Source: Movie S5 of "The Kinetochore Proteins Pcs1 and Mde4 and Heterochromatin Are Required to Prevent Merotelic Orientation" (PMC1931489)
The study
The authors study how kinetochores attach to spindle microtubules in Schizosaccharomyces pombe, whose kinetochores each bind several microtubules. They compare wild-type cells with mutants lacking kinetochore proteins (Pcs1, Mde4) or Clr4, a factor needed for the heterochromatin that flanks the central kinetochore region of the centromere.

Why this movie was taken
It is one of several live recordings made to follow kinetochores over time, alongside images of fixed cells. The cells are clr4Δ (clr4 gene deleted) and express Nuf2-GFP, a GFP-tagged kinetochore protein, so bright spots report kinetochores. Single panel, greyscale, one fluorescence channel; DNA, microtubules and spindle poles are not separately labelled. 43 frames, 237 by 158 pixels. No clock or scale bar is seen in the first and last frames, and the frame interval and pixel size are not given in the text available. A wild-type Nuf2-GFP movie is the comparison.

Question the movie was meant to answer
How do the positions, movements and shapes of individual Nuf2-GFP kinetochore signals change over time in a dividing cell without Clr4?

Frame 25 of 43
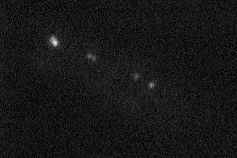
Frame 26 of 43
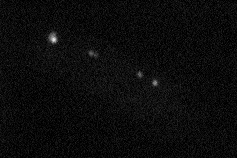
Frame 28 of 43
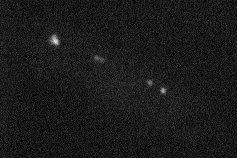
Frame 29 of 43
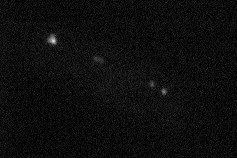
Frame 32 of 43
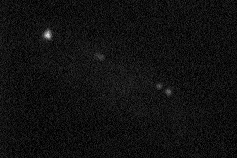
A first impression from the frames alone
The laggard drifts progressively off the pole-to-pole line, which simple tension should prevent. Seen: by eye the laggard lies slightly on one side of the line at frames 20-21, near it at frame 25, and increasingly on the other side later: about 2-3 movie pixels at frames 32-34, about 5-7 at frames 38-42 and near 9 at frame 43, with fluctuation. The line itself turns by only a few degrees. Inference: straight bundles pulling from both poles should bring the kinetochore back to the line, so a growing offset implies a bowed spindle, slack or compressed bundles, or a sideways tether such as a chromosome arm or the nuclear envelope. If the bundles are slack or pushing, the laggard may be held passively and not by balanced pulls as the notes assume. The final frame is exaggerated by far-end blur, but the trend began earlier.

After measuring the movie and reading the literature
Far end swings away; stray kinetochore stays put
In this one yeast cell the stray kinetochore ends up beside the straight line between the two ends because one end swings sideways late in division, while the stray kinetochore keeps nearly the same sideways position.

Near the end of division in this clr4-deleted fission yeast cell, most kinetochores have reached the two spindle ends, but one split, faint kinetochore is left between them. The first reader saw it leave the straight line between the ends and asked whether its microtubule bundles might be slack or pushing.

What cannot be tested comes first. Microtubules and poles are unlabelled, imaging appears to be single-plane, the wild-type movie could not be opened, and once the far spots merge at frame 35 only three points remain. Any statement about spindle shape during the late rise is inference.

The offset itself is real. It is about 2 pixels in frames 25-34, 4 in frames 35-37 and 5-8 in frames 38-42, against noise below 0.2. It rises after a plateau, not steadily from frame 25, and does not depend on the blurred last frame.

The laggard is not what moves. Against a fixed axis it shifts by at most 0.7 pixels while the far group moves sideways by 9-11, whichever of six reference windows is used. Registration of the cytoplasm shows no rotation of the cell, and the same method recovers an imposed 5-degree turn as 6. This matches the first reader's refuting condition, shown with kinetochores and not a pole marker.

A bowed spindle, one of the first reader's own options, is the likeliest reason, at about 60%. Before the rise, a second kinetochore near the far end lies on the same side in 11 of 11 frames, and segment directions turn progressively in 10 of 10. But this is evidence of a shallow standing arc, not of its growth: the two offsets do not covary within the plateau (r=-0.20), and an earlier r=0.91 came from both crossing the line. A parabola fits poorly. A far group swinging around its pole remains a serious rival. Short sideways jumps follow the laggard more than the far end, so some flutter may be its own.

Either way, the trend gives no reason to think the bundles are slack or pushing, and it does not prove balanced tension.

It is not general: none of five other mutant movies shows the same sustained rise, although two are too short to test it. S4, the closest match, stays within 2.5 pixels.

The paper shows this cell in Fig S8B without discussing offset or curvature. Late buckling of long fission yeast spindles is known. This is probably ordinary spindle geometry in one cell, of low interest.

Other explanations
(1) Far-end kinetochores swing off the true pole position, or the pole turns, with the spindle body straight: about 23%. For: the far end is the mover and the last segment is the steepest, 31.4 deg. Against: over 10 px of lasting movement of a compact spot, and the laggard already sat on a shallow arc. (2) Laggard individually displaced by a tether, arm or slack bundle: about 7%. Against: no drift on any of six axes, and the inner far kinetochore is off the line too. For: detrended jumps follow the laggard's sideways position (r=0.67), not the far end's (r=-0.04), so short flutter may belong to the laggard or to field jitter. (3) Projection, focus or cell roll: about 10%. In-plane rotation is excluded; roll and depth cannot be tested in one plane, and the far group changes focus. Against: it continues through frames 37-41 with a compact far spot.

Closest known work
Nearest opened: PMC4290452 (Ward et al. 2014; passages): fission yeast anaphase B spindles elongate against compression; a video legend notes more pronounced buckling at later stages, and buckling is cited as a failure mode in cells with condensation, envelope or spindle defects. Same: late curvature of long spindles. Differs: spindle/SPB markers and EM, no clr4 or laggard position. It also says early anaphase B spindles look straight by light microscopy. PMC12871194 (bioRxiv 2026; passages): envelope compression bends spindles, with curvature concentrated at the midzone; cites chromosome entanglement as another cause. Differs: imposed force, no laggard, and here the turn is nearer the far end. PMC13041529 (bent spindles in anaphase B): not in the open collection. PMC1993828: abstract only. Left as new: only the position of one clr4 laggard on a probably bowed spindle.

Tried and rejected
Noise alone, last frame alone, laggard drift, choice of axis and in-plane cell rotation: rejected as sources of the trend. Steady growth from frame 25: rejected, plateau to about frame 33. The laggard-inner correlation r=0.91 as evidence of a growing shared bow: withdrawn. Simple parabola: poor fit. Cell edges by thresholding were too noisy; cytoplasm registration replaced them. General property of laggards: 0 of 5 other movies. Searches for merotelic laggards with bent spindles found no direct match among open titles and abstracts.

